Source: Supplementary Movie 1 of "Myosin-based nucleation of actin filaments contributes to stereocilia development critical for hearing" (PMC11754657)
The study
MYO15A is needed for the actin-based stereocilia of cochlear hair cells to grow. The authors study a deaf mouse, jordan, with a missense mutation (p.D1647G) in the MYO15A motor domain, and test what purified wild-type and mutant motor domains do to actin in vitro.

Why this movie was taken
It allows individual actin filaments to be watched by TIRF microscopy. There are no cells. Purified 1 µM rabbit muscle G-actin (20% rhodamine-labelled, 10% biotin-labelled) is mixed at t = 0 s with a salt buffer (KMEI) that starts polymerization, with ATP in solution (25 µM), on PEG-biotin-NeutrAvidin coated glass. Rhodamine fluorescence is shown inverted, so labelled actin is dark. Three stacked panels: actin alone (top), with 1 µM wild-type motor domain, M15(wt) (middle), with jordan motor domain, M15(jd) (bottom). The printed clock runs from 90 to 780 s, 70 frames, about 10 s apart. Scale bars are probably 10 µm, as in the matching figure.

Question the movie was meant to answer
Does either motor domain change the number of actin filaments or how they grow, compared with actin alone, and when?

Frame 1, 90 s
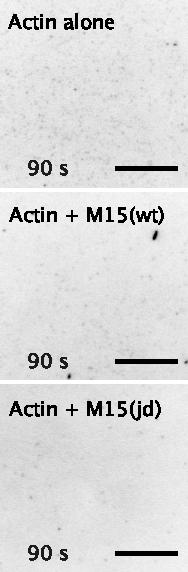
Purified actin is in its nucleation lag, with almost no filaments yet in any of the three reactions. Actin monomers polymerize in salt, but dimers and trimers fall apart readily, so forming a stable nucleus is the slow step. Once one exists, it elongates mainly at its barbed end; at 1 µM actin, known rate constants predict roughly 10 subunits per second, under 2 µm a minute. Biotin-NeutrAvidin links hold labelled actin in the TIRF field.

In hair cells, MYO15A is needed for stereocilia to grow. Myosin motors classically bind filaments and cycle on them using ATP, but here the motor domain is tested for a different ability: helping monomers become filaments. More filaments would point to nucleation (or severing), faster lengthening to an effect on elongation; jordan asks whether D1647G alters either.

At 90 s, actin alone shows only faint specks, probably tethered labelled monomers or small oligomers. The wild-type reaction already holds a dense rod about 1.5 µm long and a couple of compact objects at the field edges. The rod's length is compatible with early growth, but its intensity suggests a bundle or aggregate as readily as one filament. The jordan reaction has only sparse specks. So few objects cannot yet establish a difference.

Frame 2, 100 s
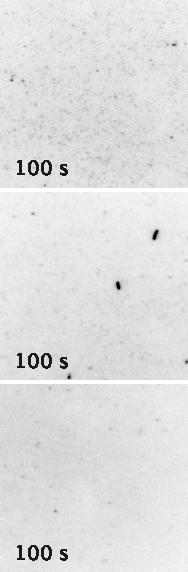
In the wild-type reaction, a second short actin rod has joined the first, and it probably polymerized in solution before being captured. It is about 1.2 µm long, yet nothing was visible at its site 10 s earlier. At the expected elongation rate a filament adds only about 0.3 µm in that time, so in-place growth would have to be several times faster. Landing onto NeutrAvidin through biotinylated actin is simpler, which means surface appearances lag behind nucleation. The original rod lengthened by 0.2 µm at most, compatible with ordinary barbed-end growth but near the resolution limit.

Two similar rods make stray debris a less likely explanation, though small bundles or preformed aggregates remain possible. In actin alone, a few specks have darkened and one near the edge is slightly elongated, perhaps a first short filament. The jordan reaction still shows only specks. An early wild-type lead is emerging, but on too few objects to claim enhanced nucleation.

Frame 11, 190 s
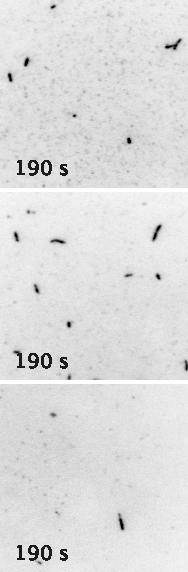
All three reactions have left the lag, but the wild-type reaction still leads in filament number: about nine or ten objects, against six or seven with actin alone and one clear filament with jordan. In actin alone, early specks darkened and lengthened in place. With M15(wt), several filaments instead appeared already more than a micron long, one by 110 s and two by 130 s, suggesting capture of filaments nucleated earlier in solution.

Elongation looks less different. The original wild-type rod gained about 1 µm in 90 s, roughly 4 subunits per second, below the predicted rate, and filaments in actin alone grew at a similar pace. That gradual lengthening weakens the idea that the rod was an inert aggregate. The second rod swivelled and shifted, probably on a single tether; motor action isn't required.

The jordan filament resolved from two neighbouring short pieces, either annealing or one partly tethered filament. The pattern fits wild-type-assisted nucleation that jordan lacks, though counts remain small.

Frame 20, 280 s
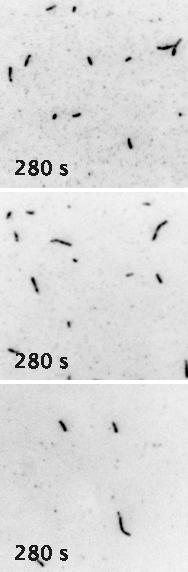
Nucleation is now feeding filaments to the surface in all three reactions, and the wild-type lead in number has almost closed. Actin alone rose from six or seven objects to about twelve, wild type from ten or eleven to about fourteen, and jordan from one or two to four. So M15(wt) looks so far as if it mainly shortened the lag, while jordan still trails actin alone.

New filaments in actin alone mostly began as specks and lengthened in place. With jordan, a blurred particle shifted between frames and gave way nearby to a rod about 1 µm long, too long to have grown from an oligomer in 10 s. It was probably a short filament formed in solution, still swinging near the glass, that became tethered and then elongated steadily. A second rod sharpened from a blur in the same way beside it.

Elongation remains similar among growing filaments: well-resolved ones in each reaction gained roughly 0.8–1.4 µm, about 3–6 subunits per second. The first jordan filament grew from one end, presumably barbed, and its new segment bent, probably held by tethers. A few short wild-type filaments barely grew. The fork in actin alone is probably two overlapping filaments, as no branching factor is present.

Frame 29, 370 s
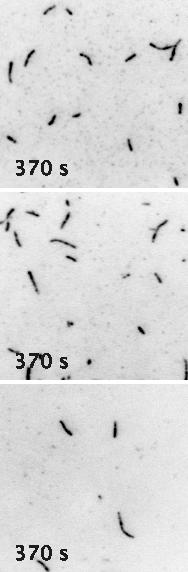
The wild-type reaction is again adding filaments faster than the others, so my suggestion that M15(wt) mainly shortened the lag now looks too narrow. Its count rose from about fourteen to twenty or slightly more, against about twelve to thirteen or fourteen in actin alone, while jordan kept its four filaments and gained one speck. Several wild-type newcomers, including one near the top and one at the bottom edge, appeared within 20 s already over a micron long, so they were probably captured after nucleating in solution. Severing could also raise the number, but I see no filament break. Jordan trailing actin alone hints at lost nucleating activity or even inhibition, on very few filaments.

Elongation begins to hint at a difference. The fastest filaments in each reaction gained about 1 µm in 90 s, roughly 4 subunits per second. But about half of the measurable M15(wt) filaments gained less than 0.4 µm, against two of nine in actin alone, so wild-type growth is patchier; the numbers are too small to say that the motor slows ends. One jordan filament swung back and forth while lengthening, probably thermal pivoting on a single tether. New growth in actin alone curved, as flexible, partly tethered filaments do.

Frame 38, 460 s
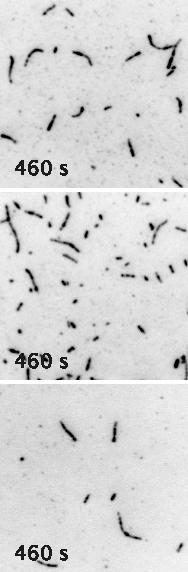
The wild-type reaction has entered a burst of filament formation, now its clearest difference from the others. It held about 20 objects at 370 s, began climbing faster from about 380 s, and has roughly 45–50 at 460 s. Actin alone climbed from about 14 to 19 or 20, and jordan from four filaments and a speck to about eight objects.

Unlike the earlier newcomers captured already long, most new M15(wt) filaments began as specks and then lengthened into short rods, so they were caught soon after nucleation. Many arose in empty areas and I see no break, which weakens severing as the source, though breakage in solution remains possible. Probably the motor domain stabilizes small actin oligomers; why the rate accelerates so late is unclear.

Older M15(wt) filaments also gather actin from their neighbours. Rods lying close together joined end to end at about 400 s into a line roughly 7 µm long, by annealing or overlap, and by 440 s part of an older curved filament had thickened, probably as other actin settled along it.

Established filaments elongate no faster with M15(wt), and on average perhaps more slowly: they gained about 0.6 µm in 90 s, against 0.8 in actin alone and 1.0 with jordan. Jordan still nucleates, but less than actin alone, so inhibition remains possible.

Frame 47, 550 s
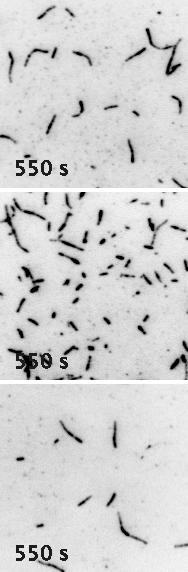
The wild-type reaction is still nucleating filaments quickly, so the burst is sustained. M15(wt) filaments rise from about 45–50 to roughly 65–75, while actin alone stays near 20 and jordan goes from about eight to eleven or twelve. Most M15(wt) newcomers start as specks that grow into short rods, but one about 2 µm long appeared in an empty area within 10 s, so capture from solution also continues.

M15(wt) filaments are now thickening as well as multiplying. Specks and short rods collect on older filaments, which become broad, uneven bundles with thin stretches between, so an apparently interrupted filament isn't evidence of severing. Actin alone and jordan stay mostly thin, which points to bound motors, though crowding itself favours contact.

Elongation looks slower with M15(wt), about 6–8 nm/s (2–3 subunits per second), against 10–13 in the other two. In other work the motor domain without nucleotide, or with ADP, roughly halved elongation (PMC9299544), so slowed ends are plausible beside tethering or competition for monomers.

Falling ATP probably explains the late burst. Published basal turnover of 0.05–0.1 per second (PMC7948958) would let 1 µM motor use 25 µM ATP in about 250–500 s, and in the study's companion movie without ATP, M15(wt) fills the field by about 120 s.

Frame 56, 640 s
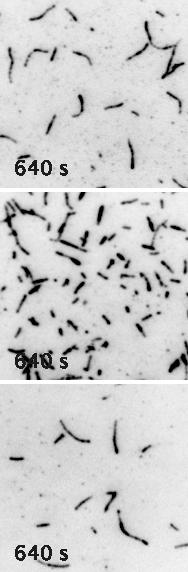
Wild-type motor domains continue to raise actin filament number, from roughly 65–75 to about 80–90, although crowding makes this approximate. Actin alone rises only from about 20 to 22 and jordan from about 12 to 15. Some wild-type newcomers begin as specks; one isolated speck became a short rod in place over the interval, as expected of a young nucleus elongating.

Bundling of wild-type filaments continues and now reaches short rods too. By 570 s a compact actin particle sat beside a short rod, and the pair then became a thicker, irregular object that persisted. Side-by-side association, perhaps aided by bound motors, is likely, so counts may understate filaments formed. I see no clear break that would support severing.

M15(wt) filaments still lengthen more slowly, about 6 nm/s (2 subunits per second) against 10–12 in the other two. Jordan filaments elongate at least as fast as actin alone: one curved filament extended from one end and short rods lengthened. So jordan's low filament number doesn't come from blocked ends. One jordan rod acquired an angled arm, either a landed filament or a bent extension. Jordan's continued new rods weaken the idea of strong inhibition; loss of the stimulating activity fits better.

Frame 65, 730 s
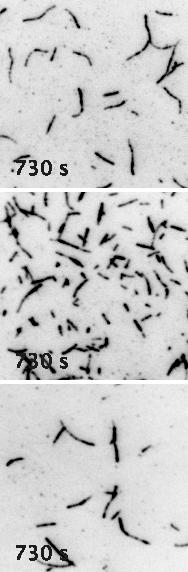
The wild-type reaction is now past its burst: M15(wt) still adds filaments, to perhaps 90–100, but crowding makes the gain over 80–90 uncertain. Total filament signal rose by only about a sixth in this interval, against almost a third in the one before. Long filaments barely extend, while some short rods lengthen and meet. One neighbouring pair touched as a V at about 710 s, parted at 720 s and touched again by 730 s, so the contact is weak, as expected of tethered filaments swinging.

Monomer depletion by so many ends could explain the slowing. It is uncertain because merging hides new filaments, and some filaments in actin alone have stalled too, while others there still grow fast.

Capture from solution is clearest in the sparse reactions. Actin alone gained a rod by 650 s, which kept swinging as if held at one point, and another by 680 s. Jordan gained a several-micron filament by 700 s, absent 10 s earlier, far too long to have grown there.

A short rod appeared beside a jordan filament at 660 s, joined it at an angle by 670 s and lay along it by 680 s. Side-by-side association therefore isn't peculiar to M15(wt), though bound motors may still aid it. Jordan reaches only about 16 objects against about 24 in actin alone, so D1647G still appears to lose the nucleation boost.

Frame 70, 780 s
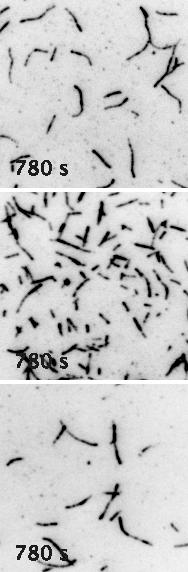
The M15(wt) reaction is now near a plateau in filament number, at roughly 90–100, but not in polymer: total filament signal still crept up about 6% in 50 s. Growth is slowing rather than finished, which fits monomer running low, though this movie doesn't measure monomer. The neighbouring M15(wt) rods that form a V came apart again at 740 s and were back in contact from 750 s, so they are probably filaments pivoting on tethers rather than stably cross-linked by motors. A speck seen near a short rod at 750 s sat on it by 760 s, so actin still collects on existing filaments.

Actin alone shows association without any myosin. A rod landed across the end of a long filament at 760 s, and by 780 s the two lay in line, so the filament gained length by capture; annealing or side-by-side overlap could look the same. Jordan gained one compact speck by about 750 s, which hasn't elongated, and one filament near the centre lengthened slightly.

Overall, M15(wt) gives three to four times the filaments of actin alone, mainly from about 380 s and with somewhat slower elongation, which favours nucleation. Jordan lacks this boost but elongates normally. Replicate fields would be needed to tell whether it inhibits; in other work, jordan without nucleotide initially suppressed assembly (PMC9299544).

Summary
Purified actin polymerizes by slow nucleation followed by elongation, mainly at barbed ends, while biotin-NeutrAvidin tethers hold filaments at the glass. At 90 s all three reactions were nearly empty, with one clear rod in M15(wt). By 190 s there were about nine or ten objects with M15(wt), six or seven in actin alone, and one clear filament with M15(jd). By 280 s actin alone had almost caught up with wild type.

From about 380 s the M15(wt) reaction entered a burst, reaching roughly 45–50 filaments at 460 s and 80–90 at 640 s, while actin alone reached about 20 and 22, and jordan about 8 and 15. Many newcomers began as specks in empty areas and became short rods, as expected of new nuclei; others were captured from solution already long. From about 400–440 s M15(wt) filaments also joined and thickened into bundles. By 780 s their number was near a plateau at about 90–100, although polymer still crept up. Actin alone and jordan stayed sparse, with fewer, often longer filaments.

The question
Number is answered clearly for this field: M15(wt) gives three to four times the filaments of actin alone. The lead is small at 190 s, almost gone at 280 s, unmistakable at 460 s and largest late. Jordan lacks this boost and stays below actin alone throughout; whether it inhibits needs replicates. Growth: neither motor speeds it. Between 280 and 640 s filaments lengthened at a median of about 7 nm/s with M15(wt), against 10–11 nm/s in actin alone and with jordan (roughly 2.5 versus 4 subunits per second). Crowding, tethering and monomer loss may contribute to this slowing. Nucleation is the best explanation for the extra filaments, since specks appear away from intact filaments. Severing in solution or better surface capture by the motor isn't excluded.

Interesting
First, M15(wt) nucleation accelerates late, after about 380 s. Falling ATP is the likely cause. In the companion movie without ATP, M15(wt) reaches roughly 90 objects by 120 s, while actin alone and jordan stay at about ten or fewer through 200 s. Published basal turnover (PMC7948958) would exhaust 25 µM ATP in about 250–500 s, and nucleation is reported to be strongest without nucleotide and weaker with ADP or ATP (PMC9299544). Confidence is high in the timing, moderate in the cause, since no nucleotide is measured here. Add an ATP-regenerating system, which should delay or abolish the burst, and measure nucleotide over time.

Second, M15(wt) filaments stay short and elongate more slowly. Many ends sharing limited monomer would explain this late on, but bound motors could also slow ends: without nucleotide or with ADP, elongation was reported at about 7.5 nm/s against 16 for actin alone (PMC9299544). Jordan slowed growth in that work but not in this movie with ATP. Confidence is moderate in the pattern, low in the mechanism. Track elongation from preformed seeds at fixed monomer with each motor, at set nucleotide.

Third, filaments meet in all three reactions, but sustained thickening is prominent only with M15(wt). An M15(wt) V touched and parted repeatedly between 710 and 750 s, and a rod in actin alone fell into line with another at 760–780 s, so simple contacts need no motor and may overstate elongation. The thick M15(wt) bundles could reflect bound motors, or just crowding. Confidence is moderate. Two-colour filaments would separate annealing from overlap; labelled motors, and actin alone at equal filament density, would test cross-linking.

